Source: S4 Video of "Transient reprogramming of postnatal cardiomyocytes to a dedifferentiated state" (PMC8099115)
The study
The authors take ventricular heart muscle cells (cardiomyocytes) from 2-day-old Sprague-Dawley rats, grow them in culture, and use a non-integrating adenovirus to make them express the four reprogramming factors Oct3/4, Sox2, Klf4 and c-Myc (OSKM). They test how the cells respond in appearance, gene expression, cell cycle and contraction.

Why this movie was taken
It is one of a set of live recordings of cultures given the OSKM virus (Ad-CMV-MKOS) or an empty control virus (Ad-CMV-Null) at days 3, 10 and 20 after transduction. This one is the OSKM virus at day 10; the matching control is a separate movie. Dose is 5 PFU per cell unless otherwise noted. Single panel, transmitted light (looks like phase contrast), no fluorescent marker, so colours report no molecule. Olympus IX83 inverted microscope, 20x objective. The black side bands are not part of the image. Many frames are repeats. Cultures were over 80% cardiomyocytes at transduction. Frame interval, duration and scale are not given.

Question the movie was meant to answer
What do the cells look like at this time, and is there any contractile movement in the culture; if so, where and how regular?

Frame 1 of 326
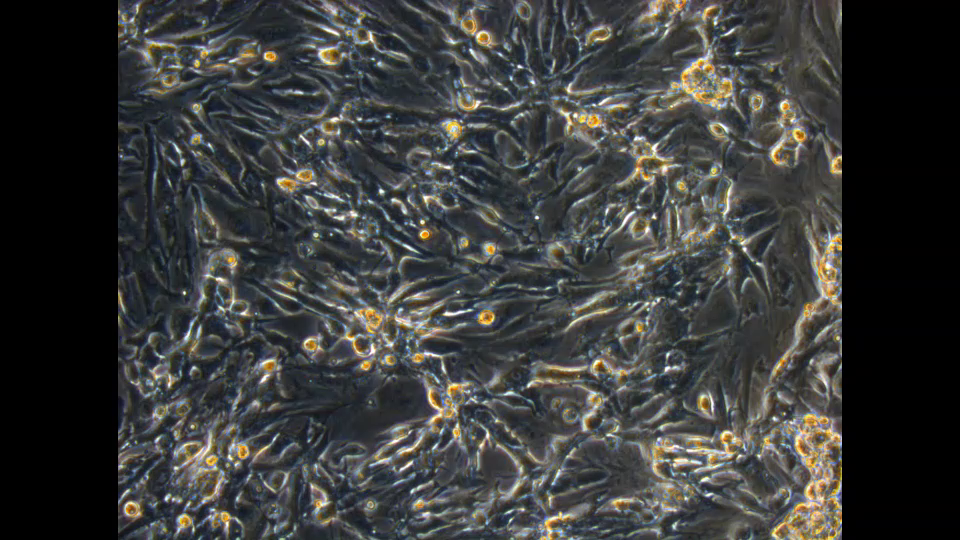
Neonatal rat ventricular cardiomyocytes normally beat in culture: pacemaker-like cells depolarize, gap junctions pass the current to neighbours, calcium enters and triggers release from the sarcoplasmic reticulum, and sarcomeres shorten. Here, adenovirus has delivered Oct3/4, Sox2, Klf4 and c-Myc, factors that in other cell types silence the mature programme and promote cycling. Ten days on, the test is whether any cells still couple excitation to contraction, and whether they do so together.

The culture is now a crowded, mixed layer rather than a uniform sheet of broad, spread cardiomyocytes. Most cells are narrow and spindle-shaped, lying in aligned streams or radiating from compact nodes, which suggests that cells at the nodes pull on their neighbours. Thick multicellular cords and mounded clusters of rounded cells stand above the layer, and thin, flat cells fill the spaces between. Scattered round, refractile cells are probably detaching, dying or dividing; phase contrast cannot separate these.

The spindle cells could be dedifferentiated cardiomyocytes or expanding fibroblasts from the initial non-myocyte minority, and shape alone cannot decide. The clusters need not be reprogrammed colonies, since cardiomyocytes also aggregate as they contract. A single frame cannot show beating; the cords and nodes are where I would look for it first.

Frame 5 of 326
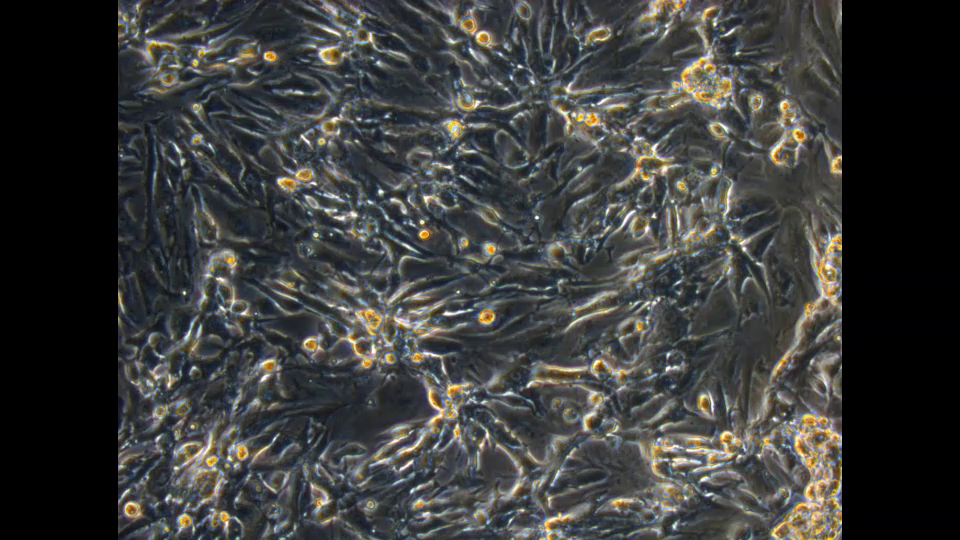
Most of the layer contracts together in this interval, the first clear beat. At the node beside the large cell-poor gap, the ring-shaped cell moves down and the small rounded cells along its lower edge move up, so they converge on the node's centre. The cord and star-shaped node, the large mounds and the spindle cells radiating from many other nodes are drawn inward at the same time. Each site pulls in its own direction and the dish itself does not drift, so this is cells shortening rather than a stage or focus shift.

Shortening at many sites in one step means that an electrical impulse still reaches them, calcium rises and myofibrils pull. The movement is small, at most about a fifth of a rounded cell's diameter, and not everything takes part: the spindle-cell stream at the field edge opposite the mounds and the floor of the gap hardly move. Those regions may hold non-contractile cells, or cells held too firmly to shorten visibly. Spindle cells between nodes may be contracting or merely being tugged, and shape does not say which. One shortening without its return gives no rhythm yet.

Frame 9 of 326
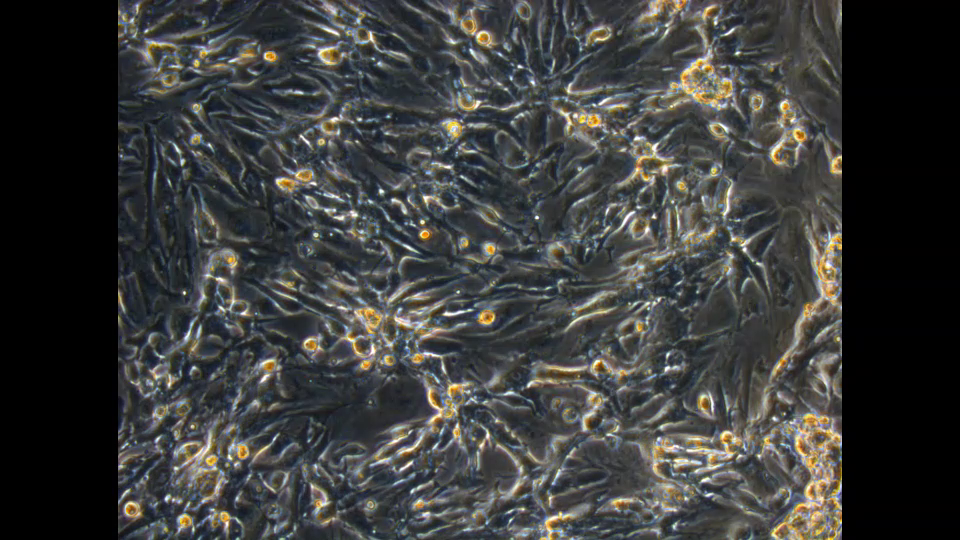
The culture relaxes together, completing the return stroke of the first beat. The ring-shaped cell and the small rounded cells beneath it move apart again, the cord and star-shaped node drop back, and the mounds and most other nodes give up the larger part of their displacement at once. Quick recoil along the same path is what myofibrils do when calcium is pumped back into the sarcoplasmic reticulum and stretched neighbours pull them out; crawling cells would not retrace it across the field.

Relaxation is not quite even. The node beside the gap and the spindle stream leading from it keep more of their shortening than the rest, and the cord has swung slightly past where its upward pull began, probably because neighbours still holding tension draw on it. The mounds and the cord are also now less displaced than in frame 1, while the opposite side is not, so the mound side was probably already shortening when the movie opened. That suggests an impulse entering from that side and passing across the layer, though one beat is thin evidence for a direction.

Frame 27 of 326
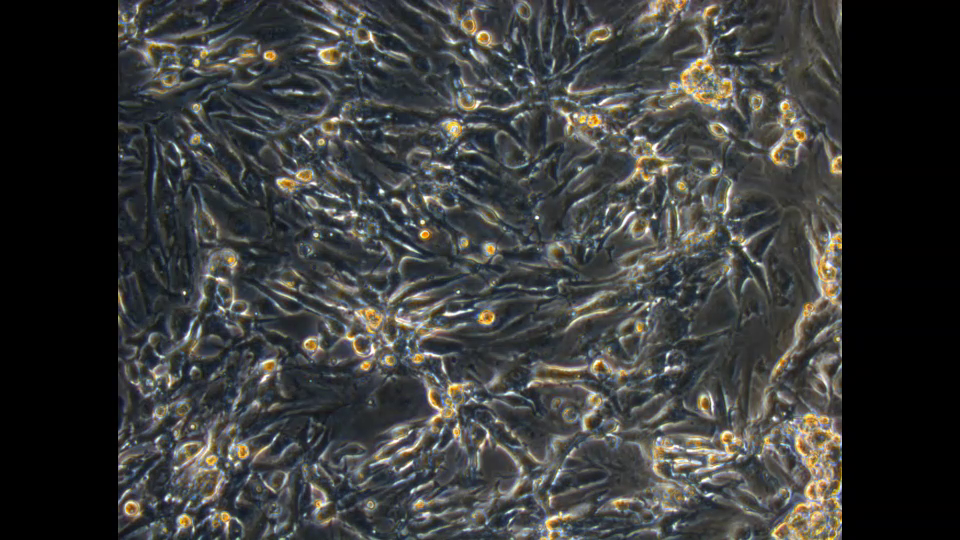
The layer finishes relaxing and comes to rest. The last small displacements, largest at the node beside the large gap, fade over the first part of this interval, and then the nodes, the cord, the mounds and the spindle-cell streams all hold their positions. The slow final settling after a quick recoil is what an elastic, viscous cell layer would show once calcium has fallen and the myofibrils have let go.

This is diastole for the whole field, not for one site: no node shortens alone while the others wait. If separate groups of cardiomyocytes were firing on their own clocks, some should have moved during this pause. The quiet therefore fits cells that share an impulse and rest until the next one, although the real length of the rest is unknown because the frame interval is not given.

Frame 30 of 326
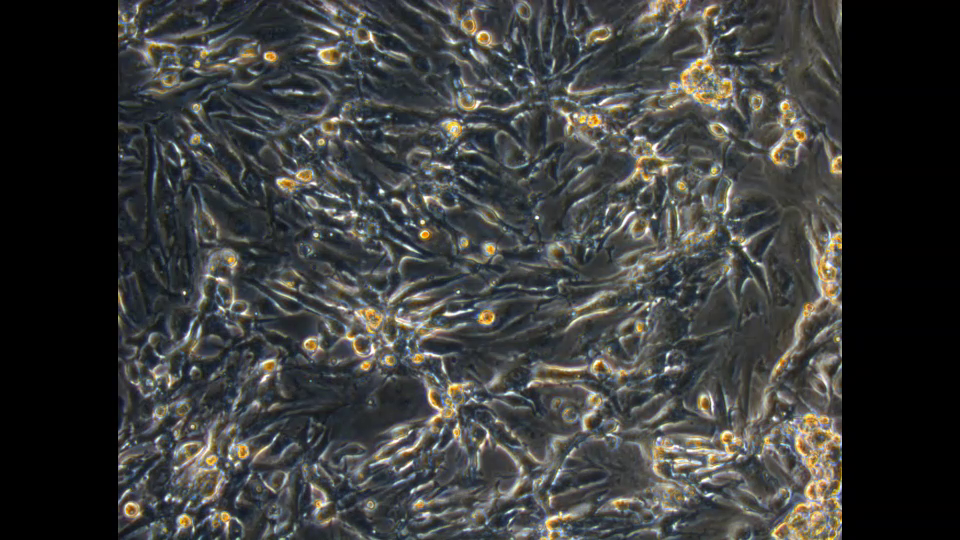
The layer stays in diastole. The cord, the dark, crowded cells beneath it, the node beside the large gap and the mounds all keep their resting positions, and faint changes in texture around the cord carry no direction or displacement, so they are not a beat.

Nothing here suggests that the cord is firing by itself. Its cardiomyocytes, like those at the node, are probably waiting with calcium low for the next shared impulse.

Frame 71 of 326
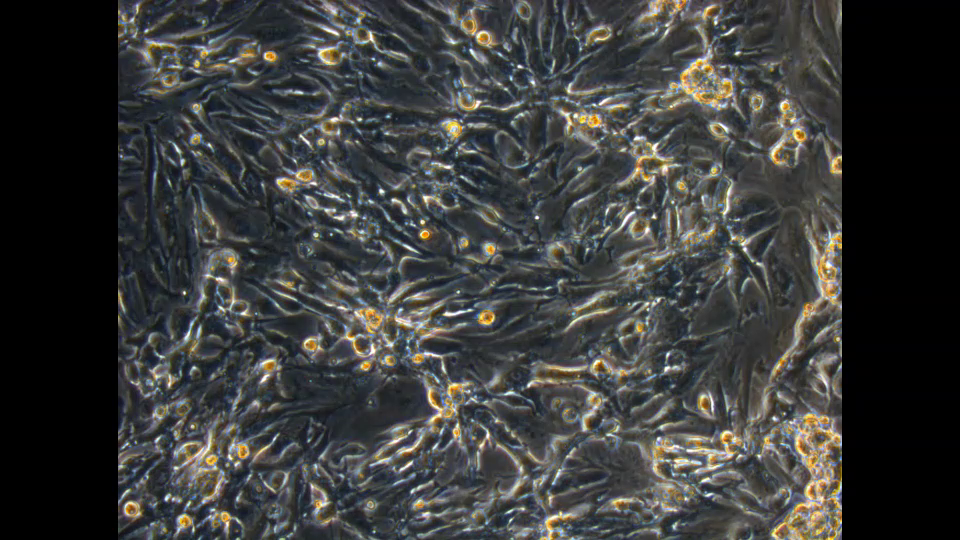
The whole layer remains at mechanical rest through a long pause. The node beside the large gap, the granular cord and star-shaped node, the spindle-cell streams and the mounds all hold the positions they settled into after the first beat, and no part of the field twitches alone.

The cells can contract, as the first beat showed, so this stillness reflects missing excitation rather than missing myofibrils in the sites that moved. The pacemaker driving them is probably slow, or its impulse sometimes fails to enter this part of the layer. Neonatal cardiomyocyte sheets usually beat steadily, and here the rest already lasts many times longer than the contraction did. Many frames are repeats and the interval is unknown, so this remains a comparison within the movie, not a rate.

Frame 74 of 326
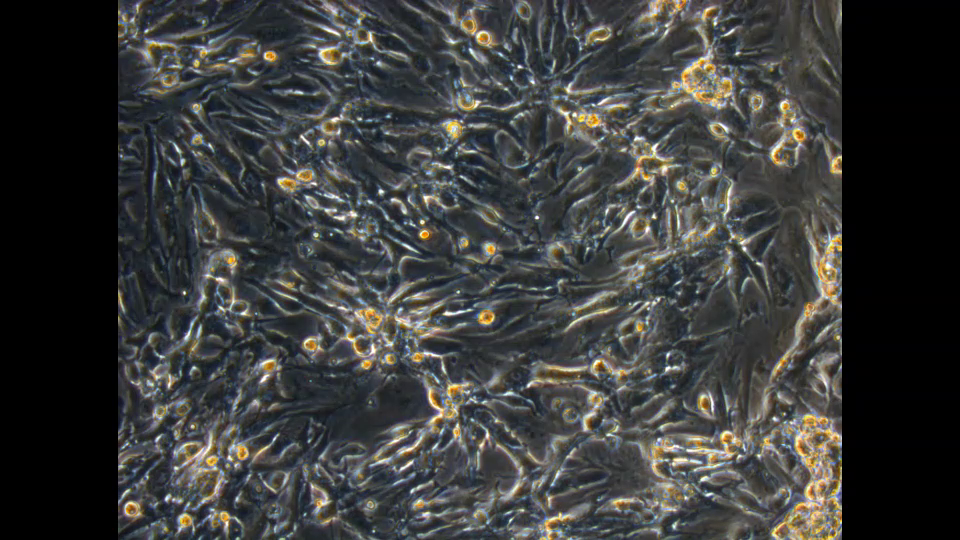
The second beat begins, and the layer shortens across the field within one visible step. Cells converge on the same nodes and in the same directions as at frame 5, so the same contractile groups are being recruited again. The cord is pulled up, the mounds move, and the small rounded cells of the node beside the gap rise toward its centre.

The stage of shortening differs across the layer. The mound side and the cord have reached about four fifths of their eventual movement by comparison with the first beat, while the opposite side and the node beside the gap are only a little over half way. The ring-shaped cell has barely started down. This gradient supports an impulse that enters from the mound side and spreads toward the node, as frame 1 hinted. Conduction across a mixed layer takes this form when cardiomyocytes are joined by gap junctions, directly or through non-myocytes. Slower shortening at the node could contribute to its lag, and voltage is not reported here. About 70 frames separate the two onsets, giving a first interval but not a rhythm.

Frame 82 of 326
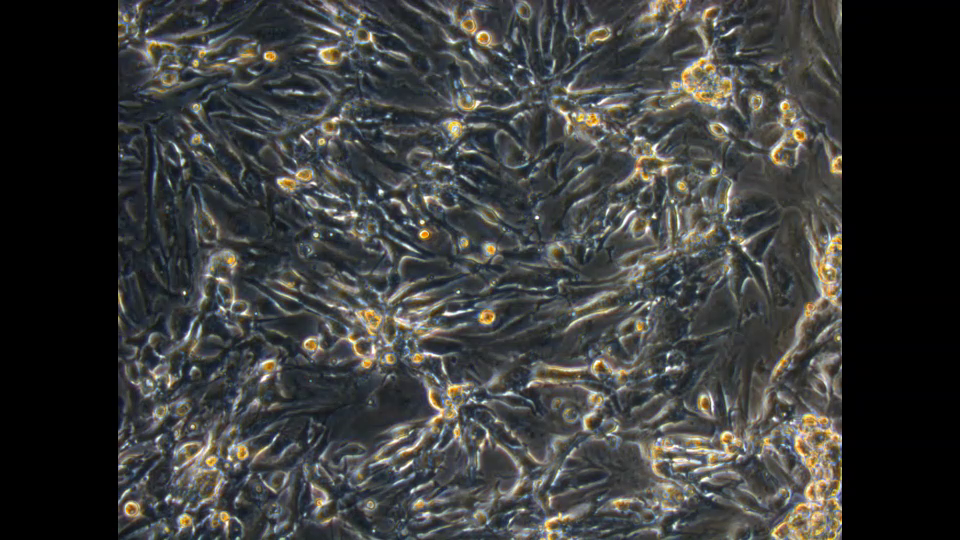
The second contraction reaches its peak and starts to release. Shortening becomes complete on every side of the field shortly after frame 74, with much the same strength and pattern as the first beat. By the end of the interval the cord and the mounds have begun to fall back, while the ring-shaped cell is still being drawn down into the node beside the gap.

The node thus follows the cord in peak as well as in onset, which fits late activation there. Its cells may also hold tension longer because they are pulled from many sides, so a slower local contraction cannot be excluded. Repeating the same inward movement at so many sites means that the contractile groups keep their sarcomeres, calcium cycling and attachments. The stream at the field edge opposite the mounds again stays nearly still, so it is probably not contributing force.

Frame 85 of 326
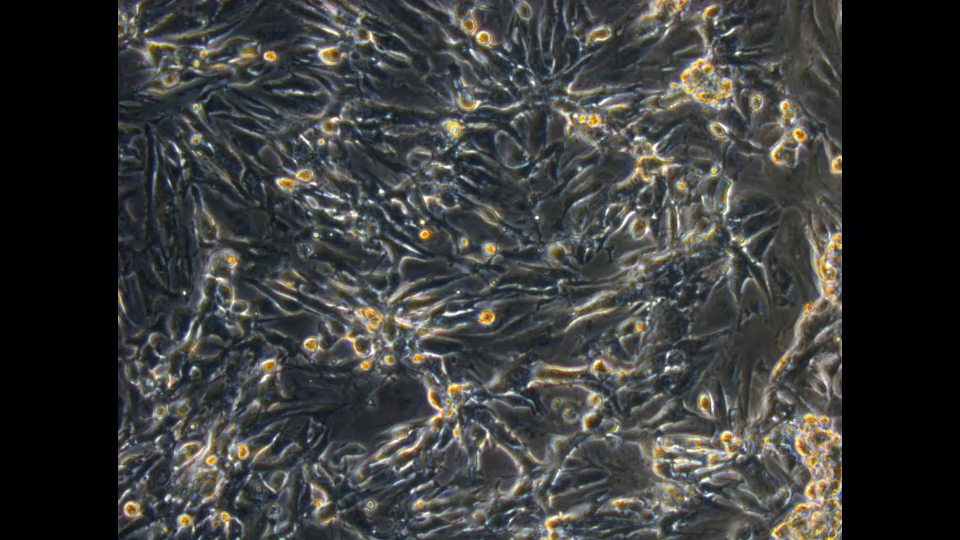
The layer relaxes from the second beat. Most of the shortening is lost in this short interval: the ring-shaped cell rises, the small rounded cell beneath it drops, the cord and star-shaped node sink back, and the mounds and other nodes spread at nearly the same time. As after the first beat, the node beside the gap is last, keeping nearly twice the remaining displacement seen elsewhere.

Synchronous recoil fits calcium being cleared in all the active cells after one shared impulse, with elastic neighbours restoring their positions. The cord again swings slightly past rest, which probably reflects the crowded cells beneath it still pulling as the cord lets go. The field therefore works as a coupled whole with small local differences in timing.

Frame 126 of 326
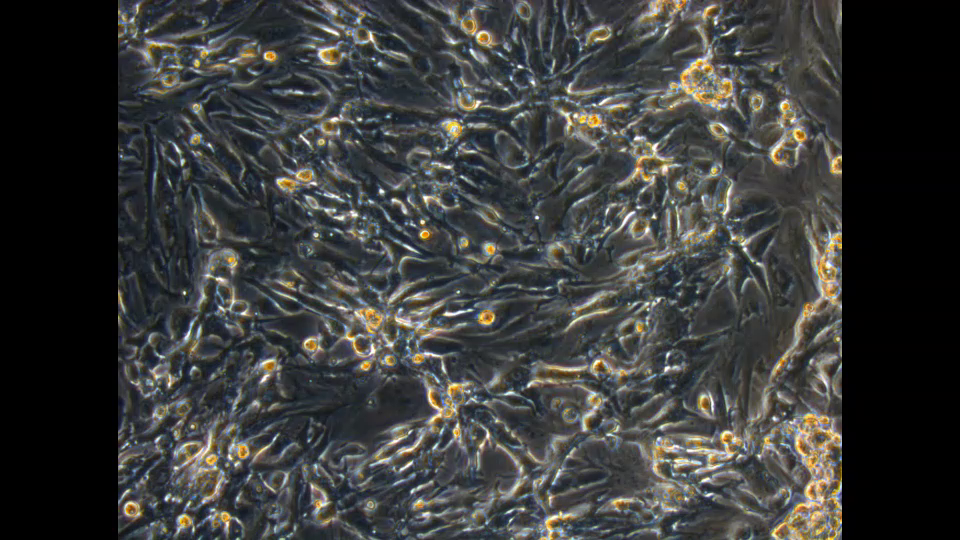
The culture completes its relaxation and returns to rest everywhere. The node beside the large gap, where the ring-shaped cell and the small rounded cell beneath it keep their wide resting spacing, settles last, and then the cord, the mounds and the spindle-cell streams stay in place with it.

The layer has come back to the same arrangement after two beats, so the contractions leave no lasting displacement. Elastic neighbours and fixed adhesions probably reset it each time. No site fires between beats, which again points to a shared trigger rather than independent local pacemakers. Calcium is probably low and the cells excitable, waiting for the next impulse.

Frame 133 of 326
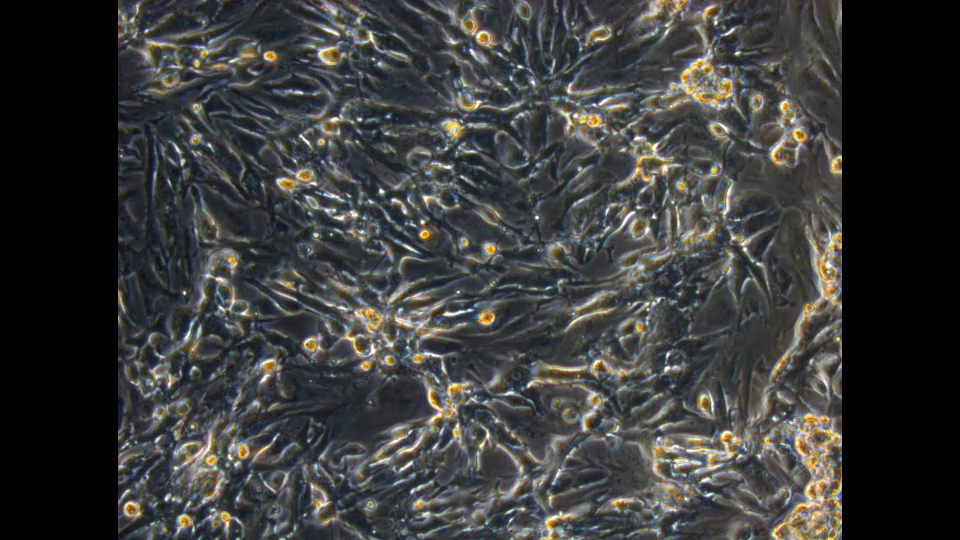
The layer stays in diastole, with every node, the cord and the mounds at their resting positions. Faint changes of contrast around the cord have no common direction and are not shortening.

The pause since the second beat is by now long compared with the contraction itself, as it was after the first. The sites that beat have shown that they can shorten strongly enough to move their neighbours, so this is a rest between impulses and not a loss of contractile function.

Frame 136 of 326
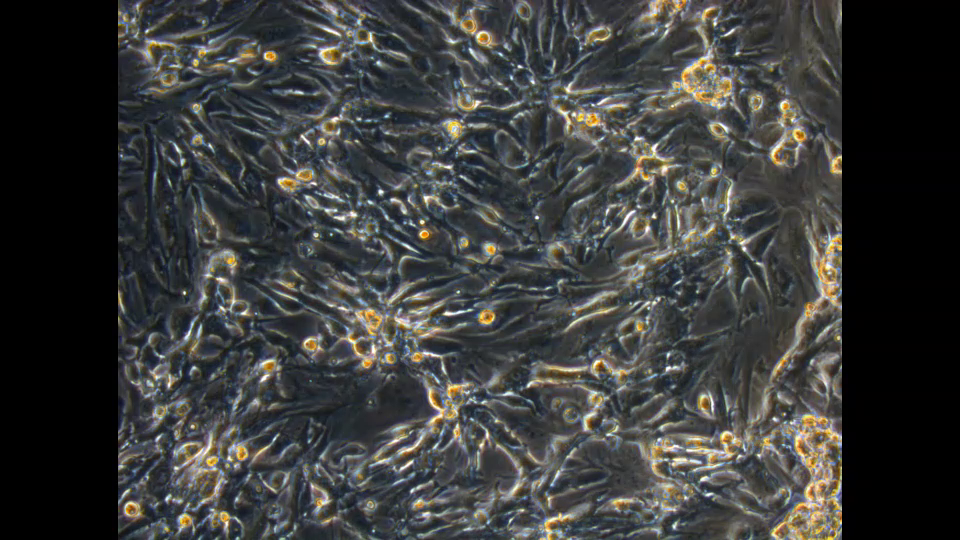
The third beat contracts the whole responsive part of the layer. The ring-shaped cell is pulled down and the small rounded cells rise toward it in the node beside the gap, the cord and star-shaped node are drawn up, and the mounds and other nodes shorten with them. All sides have reached full displacement, matching the first two beats in strength and in the direction each cell moves.

Such repeatability means that the same cells are excited each time and that the same mechanical links carry their pull. A full, all-or-none response fits an action potential that either crosses the layer or does not occur. The rise is too fast between visible steps to show which side led this time. Its onset comes about 60 frames after the second, compared with about 70 between the first two, so the beat is recurrent and already somewhat uneven, in frames rather than real time.

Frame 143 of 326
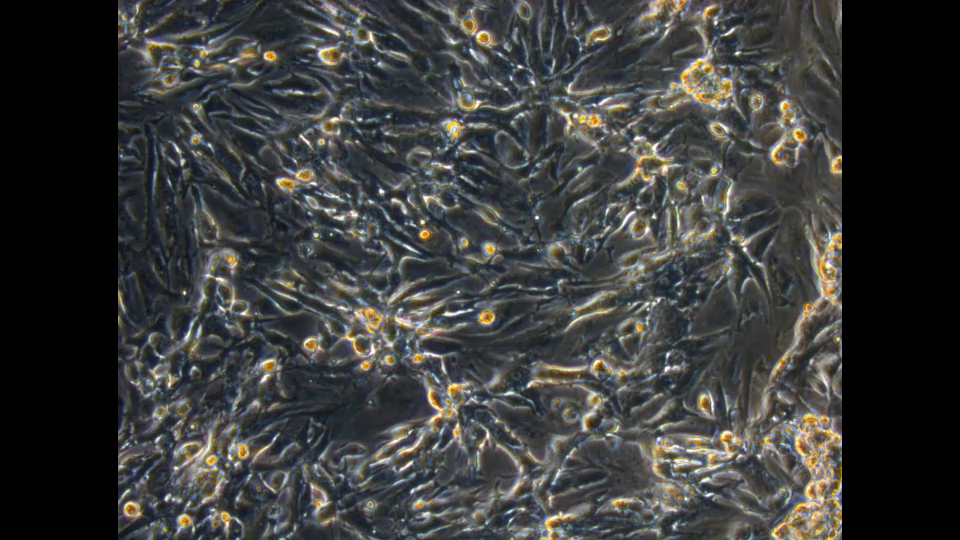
The whole layer relaxes from the third beat. The mounds, the star-shaped node and most of the field lose about a third of their shortening first, and the cord has already swung back through rest, while the node beside the gap and the stream running from it are still more than four fifths shortened. By the end almost all of the displacement is gone, and the ring-shaped cell and the rounded cells beneath it have moved apart.

The late release at the node repeats what the first two beats showed, so it is a property of that site: later activation, slower calcium removal, or tension held by cells pulling from several sides. The movie cannot rank these. The cord's swing past rest again seems to be passive, caused by neighbours that are still shortened. Quick release over the whole field shows that calcium is cleared effectively in the cells that contract, and that one impulse gave one twitch with no sustained contraction.

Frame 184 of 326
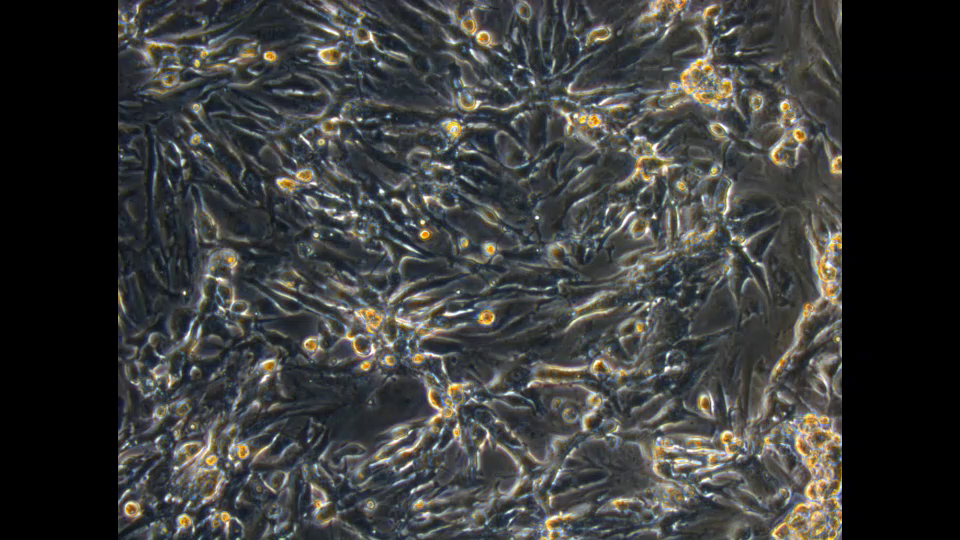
The layer returns to diastole after the third beat. The small remaining displacement at the node beside the large gap fades early in the interval, and the ring-shaped cell, the rounded cell beneath it, the cord, the star-shaped node and the mounds then hold their positions.

Once again every site rests together and to the same arrangement. Independent groups would be expected to break this silence, so it supports one source of excitation for the field, probably on or beyond the mound side where the earlier shortening began. Nothing in the movie shows the pacemaker itself.

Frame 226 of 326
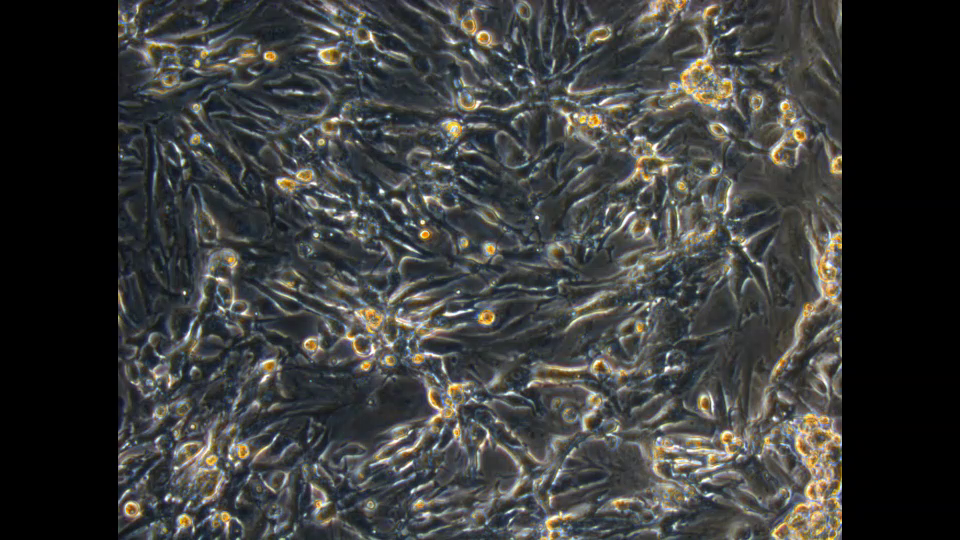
The layer stays at rest everywhere, and this diastole has become the longest of the movie. The node beside the large gap, the stream above it, the cord and the mounds keep their places, with no partial or local twitch.

The rests after the first and second beats each ended sooner, after roughly 60 and 50 frames, whereas more than 80 have passed since the third relaxed. The pacing of this field is therefore uneven, assuming that the frames are evenly timed. The cells themselves contracted and relaxed normally, so the delay lies upstream: a slow or variable pacemaker, or an impulse that failed to enter the layer. Repeated frames limit this to relative timing.

